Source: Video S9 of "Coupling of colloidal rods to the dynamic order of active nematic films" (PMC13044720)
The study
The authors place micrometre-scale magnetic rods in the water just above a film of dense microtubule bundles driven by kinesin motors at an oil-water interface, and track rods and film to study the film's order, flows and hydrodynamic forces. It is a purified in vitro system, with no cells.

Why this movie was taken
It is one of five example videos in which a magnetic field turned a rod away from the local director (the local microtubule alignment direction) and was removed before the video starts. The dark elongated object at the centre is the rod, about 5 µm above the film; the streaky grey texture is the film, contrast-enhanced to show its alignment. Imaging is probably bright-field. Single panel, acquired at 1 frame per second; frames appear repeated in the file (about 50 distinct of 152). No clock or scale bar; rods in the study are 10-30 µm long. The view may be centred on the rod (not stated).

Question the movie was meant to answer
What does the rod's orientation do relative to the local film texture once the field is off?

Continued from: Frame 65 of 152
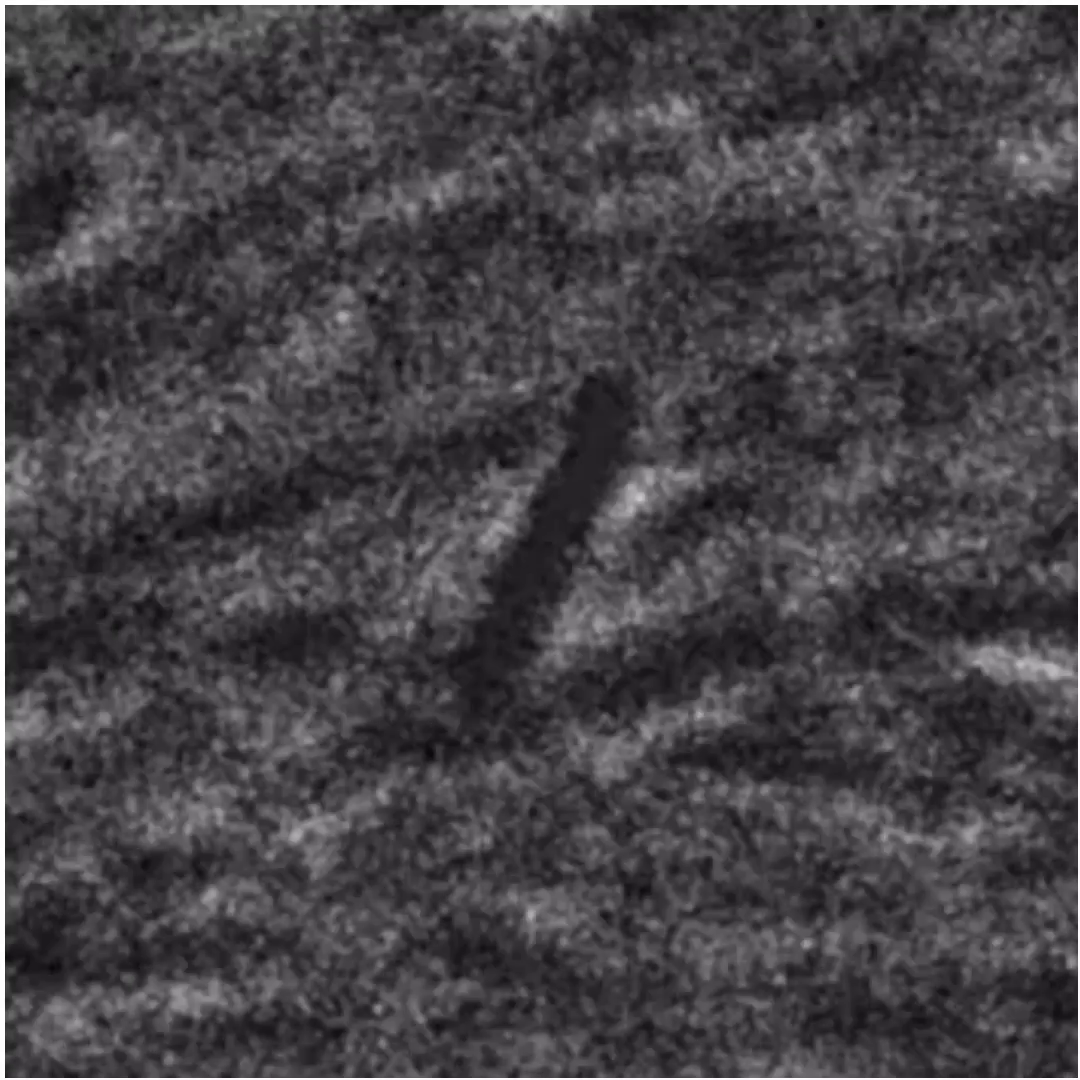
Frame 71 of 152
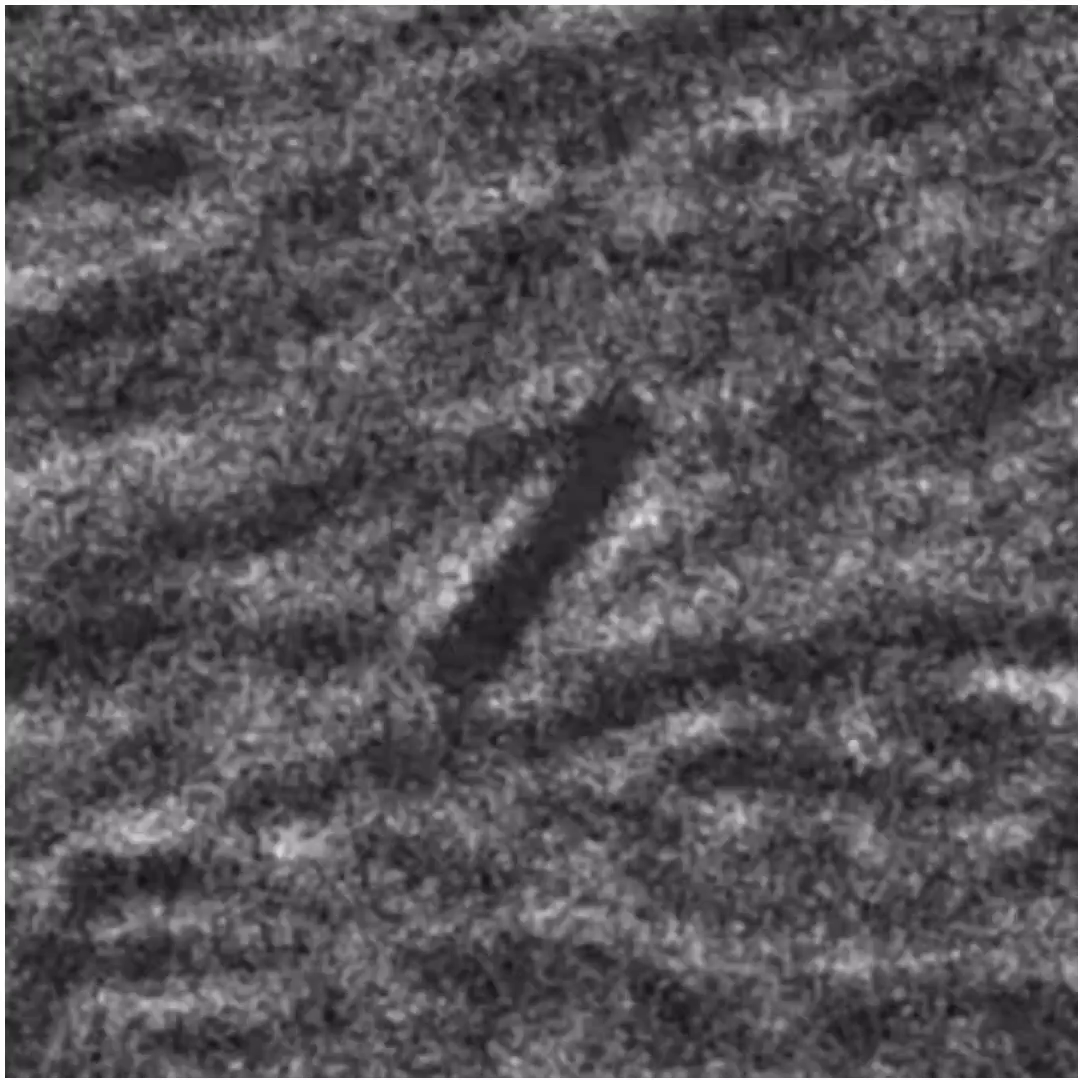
The rod turns toward the director again, undoing the last reversal. Its angle to the neighbouring bundles falls from about 45° to roughly 35-40°, near its earlier smallest value. It comes unevenly: a quick turn over the first few images, a small step back within outline error, then a further gain. The reversal was therefore short-lived, and part of it may have come from the rod's blurred lower end.

This time the film's motion agrees with the turn. Relative to the rod, bundles beyond its upper end slide right along the director by about a quarter of the rod's length, while those below move much less. Such a velocity difference would turn the rod in the observed sense, so kinesin-driven shear is probably contributing, although it is too slow to account for the whole 10° and earlier mismatches show it isn't the whole story.

At the far upper left, a compact dark patch that has been moving in with the film tilts from steep to nearly parallel with its neighbours. Right of the lower end, bundles still arch over and tip the other way, without a clear defect.

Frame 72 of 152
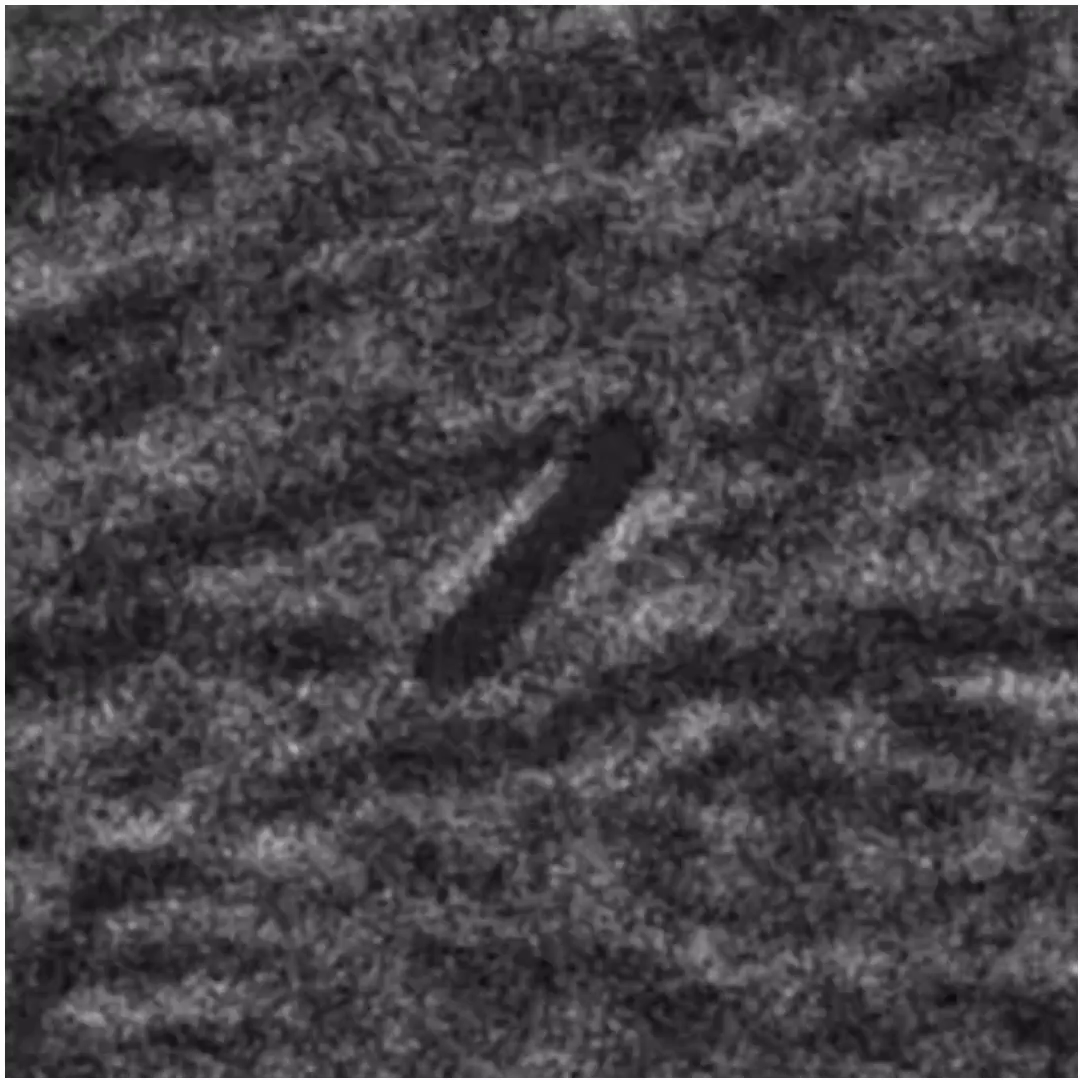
The rod continues turning toward the director, gaining about 2-4° in this single step. It now crosses the neighbouring bundles at roughly 35°, matching its closest approach so far. Its upper outline was softer in the previous image, so part of this gain could be measurement error, but it continues the last turn in the same direction. The bundles beside it keep their tilt, so the rod is again the one rotating.

The film's motion fits the turn. Bundle segments beyond the rod's upper end slip slightly right along the director, while those below its lower end slip slightly left. This is the shear sense that would carry the rod's ends toward alignment, probably driven by kinesin sliding, though the displacements are small.

Below the lower end, the band again looks nearly continuous with the oblique bundle to its left. That link has come and gone before, so I would not call it a lasting reconnection.

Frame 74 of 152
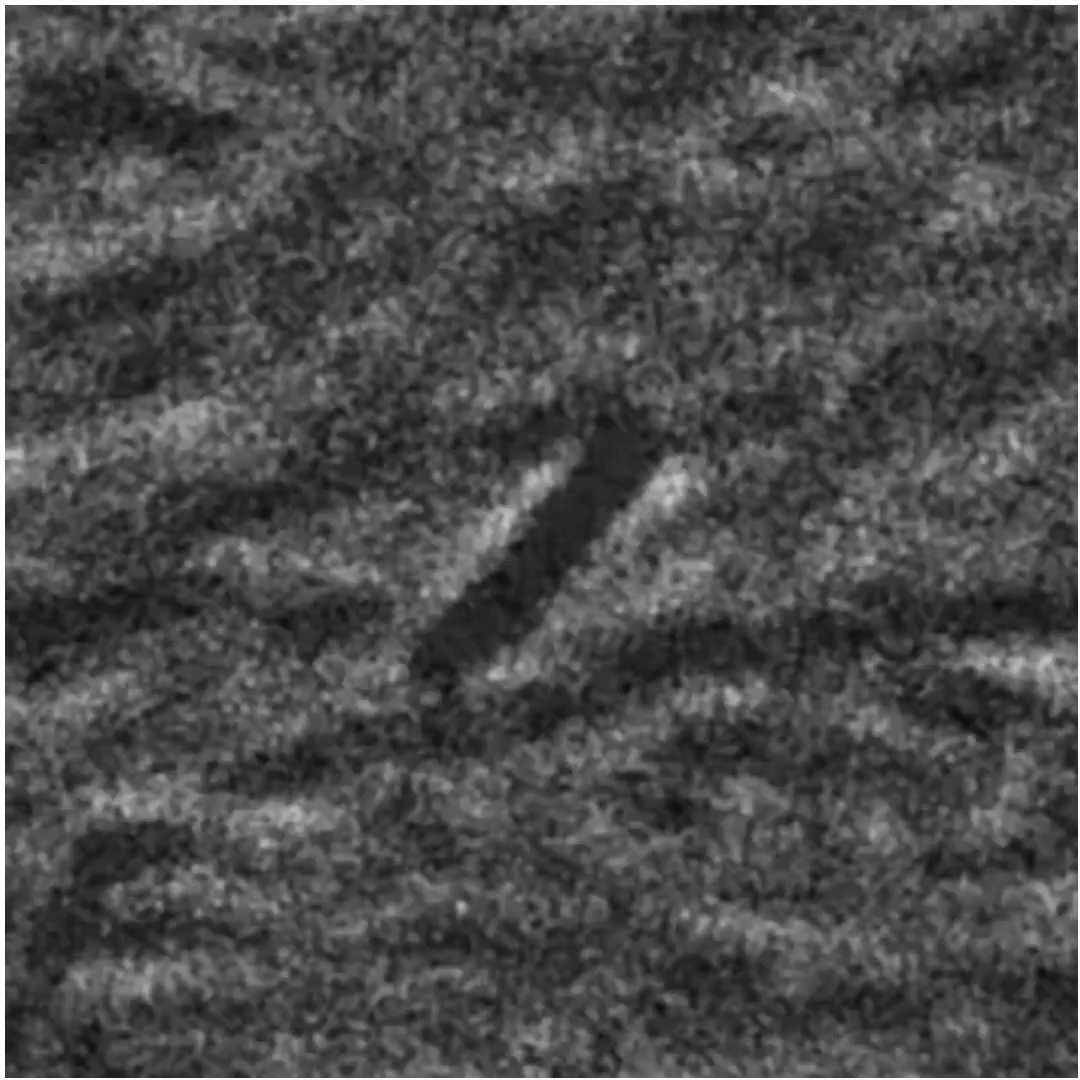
The rod's turn toward the director has slowed. It gains at most 1-3°, within the outline error of its softened ends, so it still crosses the neighbouring bundles at roughly 30-35°. It has kept the gain from the last step.

The film, however, is moving. Most bundles slide past the rod by nearly a tenth of its length, while the rod stays in mid-view. Unlike the earlier recentring, rod and film don't shift together, so this is real relative drift, probably because the film's flow outpaces a rod suspended above it. Mostly uniform drift gives little torque. Bundles beyond the upper end also slip right relative to those below. This is the aligning sense, probably from kinesin-driven shear, but it produced little measurable turn.

Left of the rod's lower half, a short streak has flattened and tips slightly the other way, so the local director may be less uniform there, though contrast changes could contribute. The arch to the right persists.

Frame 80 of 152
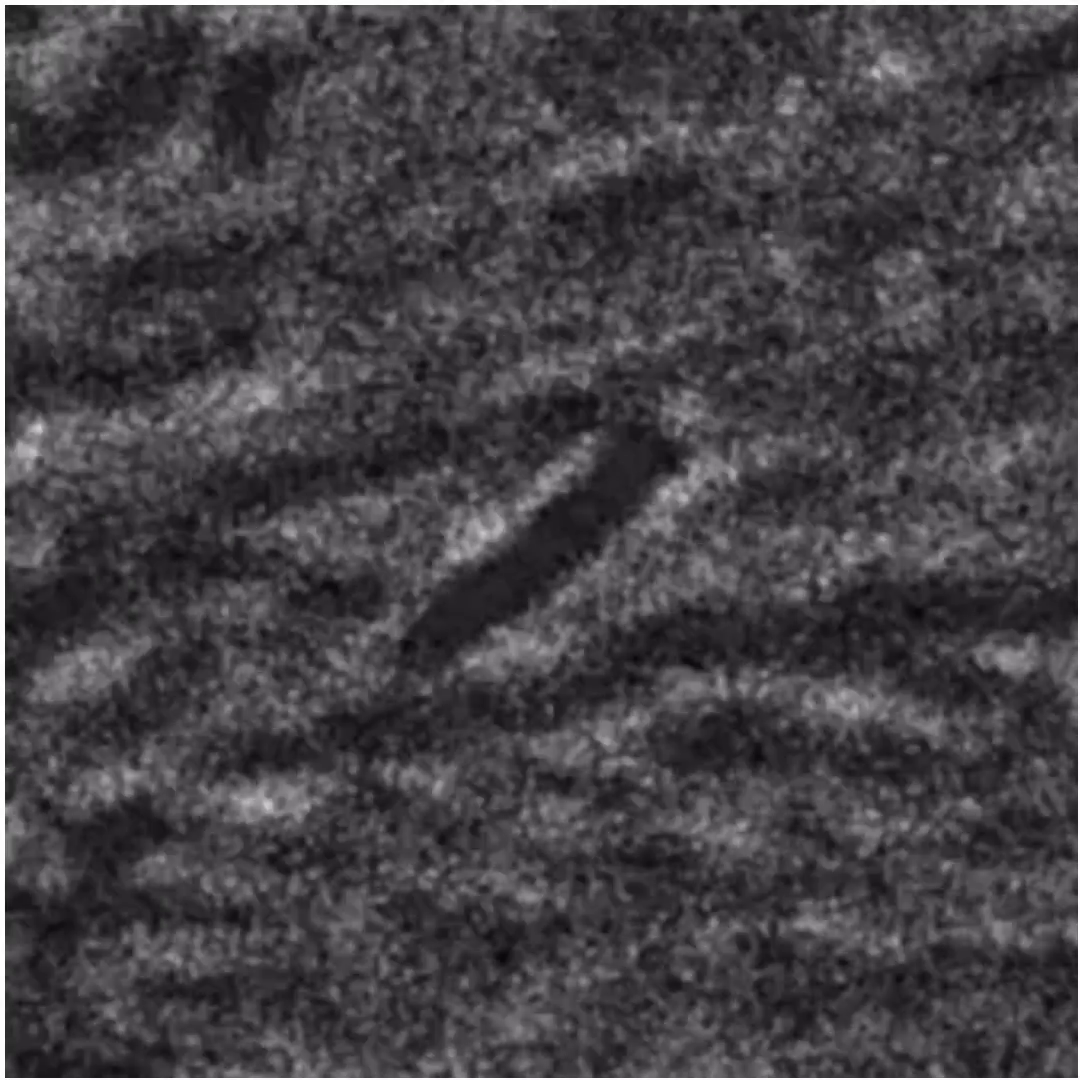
The rod has turned decisively toward the director after a pause. It barely rotated at first, then gained about 10-12° in the latest image, so it now crosses the neighbouring bundles at roughly 25-30°, its closest approach so far. The bundles to its left keep nearly the same tilt, so there the rod itself is turning. Those to its right have flattened by several degrees in the same sense, so the film turns too, but much less. The jump exceeds outline error. Such stepwise progress could mean that the torque on the rod fluctuates, or that Brownian kicks ride on a steadier drift.

The film's motion favours this turn. Relative to the rod, bundle segments above and left of it slide right along the director, while a segment below its lower end creeps left. Kinesin sliding probably drives this shear, but at the measured rate it would turn the rod only about 2° in this step, and bundles beyond the upper end moved most before the rod turned.

Beside the lower end, the arch persists as a clearer, more continuous bend. At the far upper left, a compact dark patch stands steeply across its neighbours. It could be a gap between bundles or something suspended above the film, so it doesn't establish a defect.

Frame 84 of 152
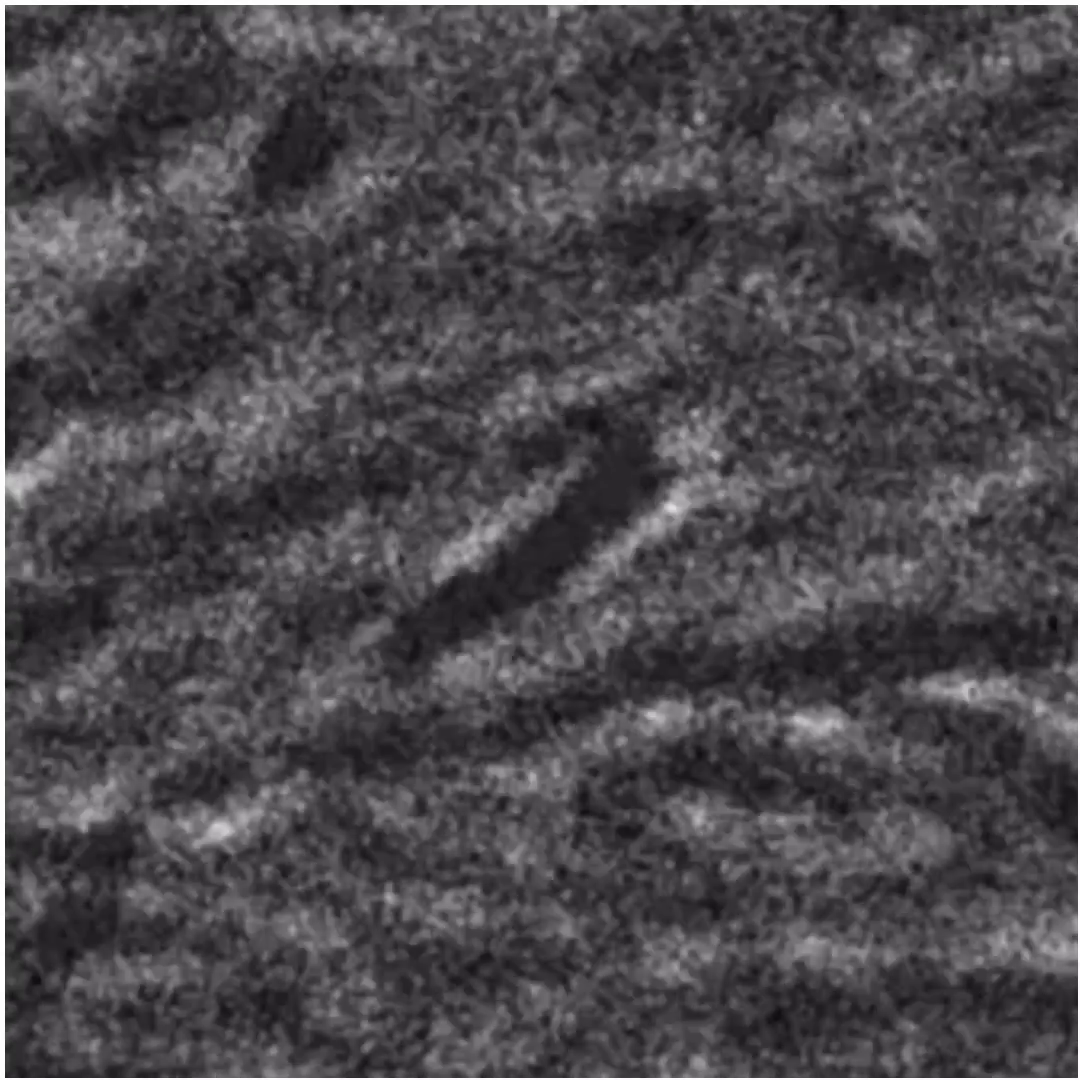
The rod's approach to the director has stalled again. It first gained a few more degrees, then gave most of it back over the next two images, so it still crosses the nearby bundles at roughly 20-25°. Its ends are soft enough that part of this back-and-forth could be outline error, but the large earlier gain has broadly held.

Kinesin-driven shear probably continues. Bundles above the rod slide right and those below slide left, the aligning sense, yet the rod makes no net turn. As a rod nears the director, simple shear along it exerts less turning torque, so noise may now compete more evenly with alignment. The film also drifts downward past the rod, which should turn it little.

The steep upper-left patch leans back toward its neighbours' direction while moving with the film. It now looks compact, sharply bounded and almost as evenly dark as the rod, with a bright rim on one side. A suspended particle or short rod therefore seems at least as likely as a distortion of the bundles. To the right of the rod, the arch dims and breaks in places, while bundles farther right now bend downward more sharply. This suggests bending is spreading sideways, still without a clear defect.

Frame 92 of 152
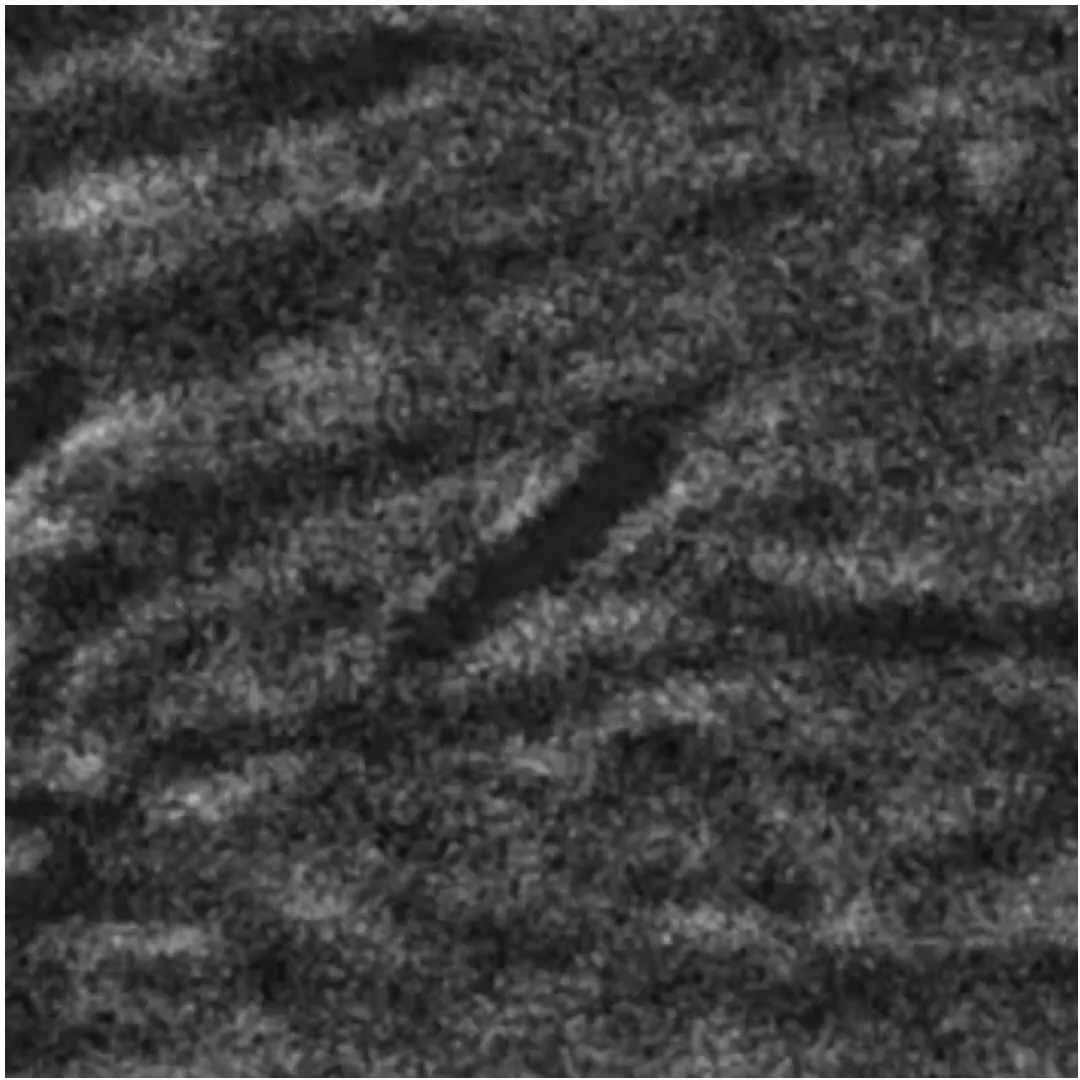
The rod's alignment has plateaued. It drifts back from the director by about 4-5° over several images and then mostly recovers in the last one, and it still crosses the bundles to its left at roughly 25°. Bundles to its right lie flatter, so the rod spans a gently curved director and has no single direction to settle along.

Kinesin-driven flow probably continues. Most of the film drifts upward past the rod by about a tenth of its length, while bundles above it also slip right and the segment below its lower end slips left. This is still the aligning sense, and at the measured rate it should have gained the rod several degrees over these images. The rod made no net progress, so noise or a local eddy must have offset it.

The dark upper-left patch keeps moving right with the film, leans over into line with its neighbours and merges with a long dark streak, so the texture above the rod now looks more uniform. The sharp downward bend at the far right has faded rather than grown, so my suggestion that bending was spreading sideways is not supported.

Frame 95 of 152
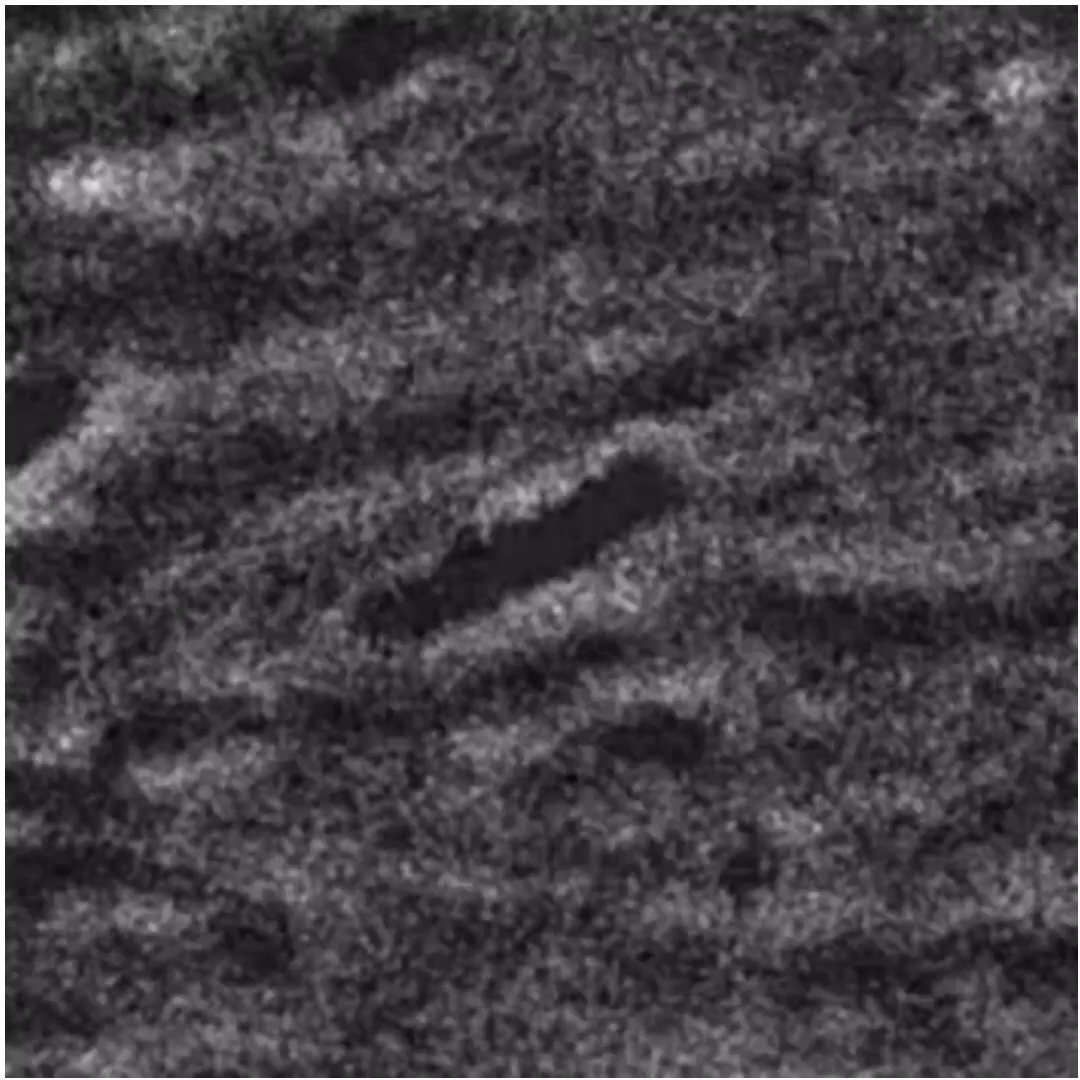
The rod has abruptly come close to alignment, so the plateau I described was a pause rather than an end point. In one new image it turns about 10-13° toward the director, similar to its earlier largest step, and now lies within roughly 10-15° of the bundles to its left. Those bundles keep nearly the same tilt. The flatter ones to its right still differ by about 20°, so alignment is only with part of a curved director.

The step probably covers more than one second. An image seems to be missing here, and bundles above the rod slip right relative to those below by about twice the usual amount. That aligning shear is real, but it would turn the rod only about 2°. The remainder could be a brief burst of kinesin-driven flow close to the rod, or Brownian rotation, which could turn a rod at the short end of the study's range by several degrees per second. The texture can't separate these.

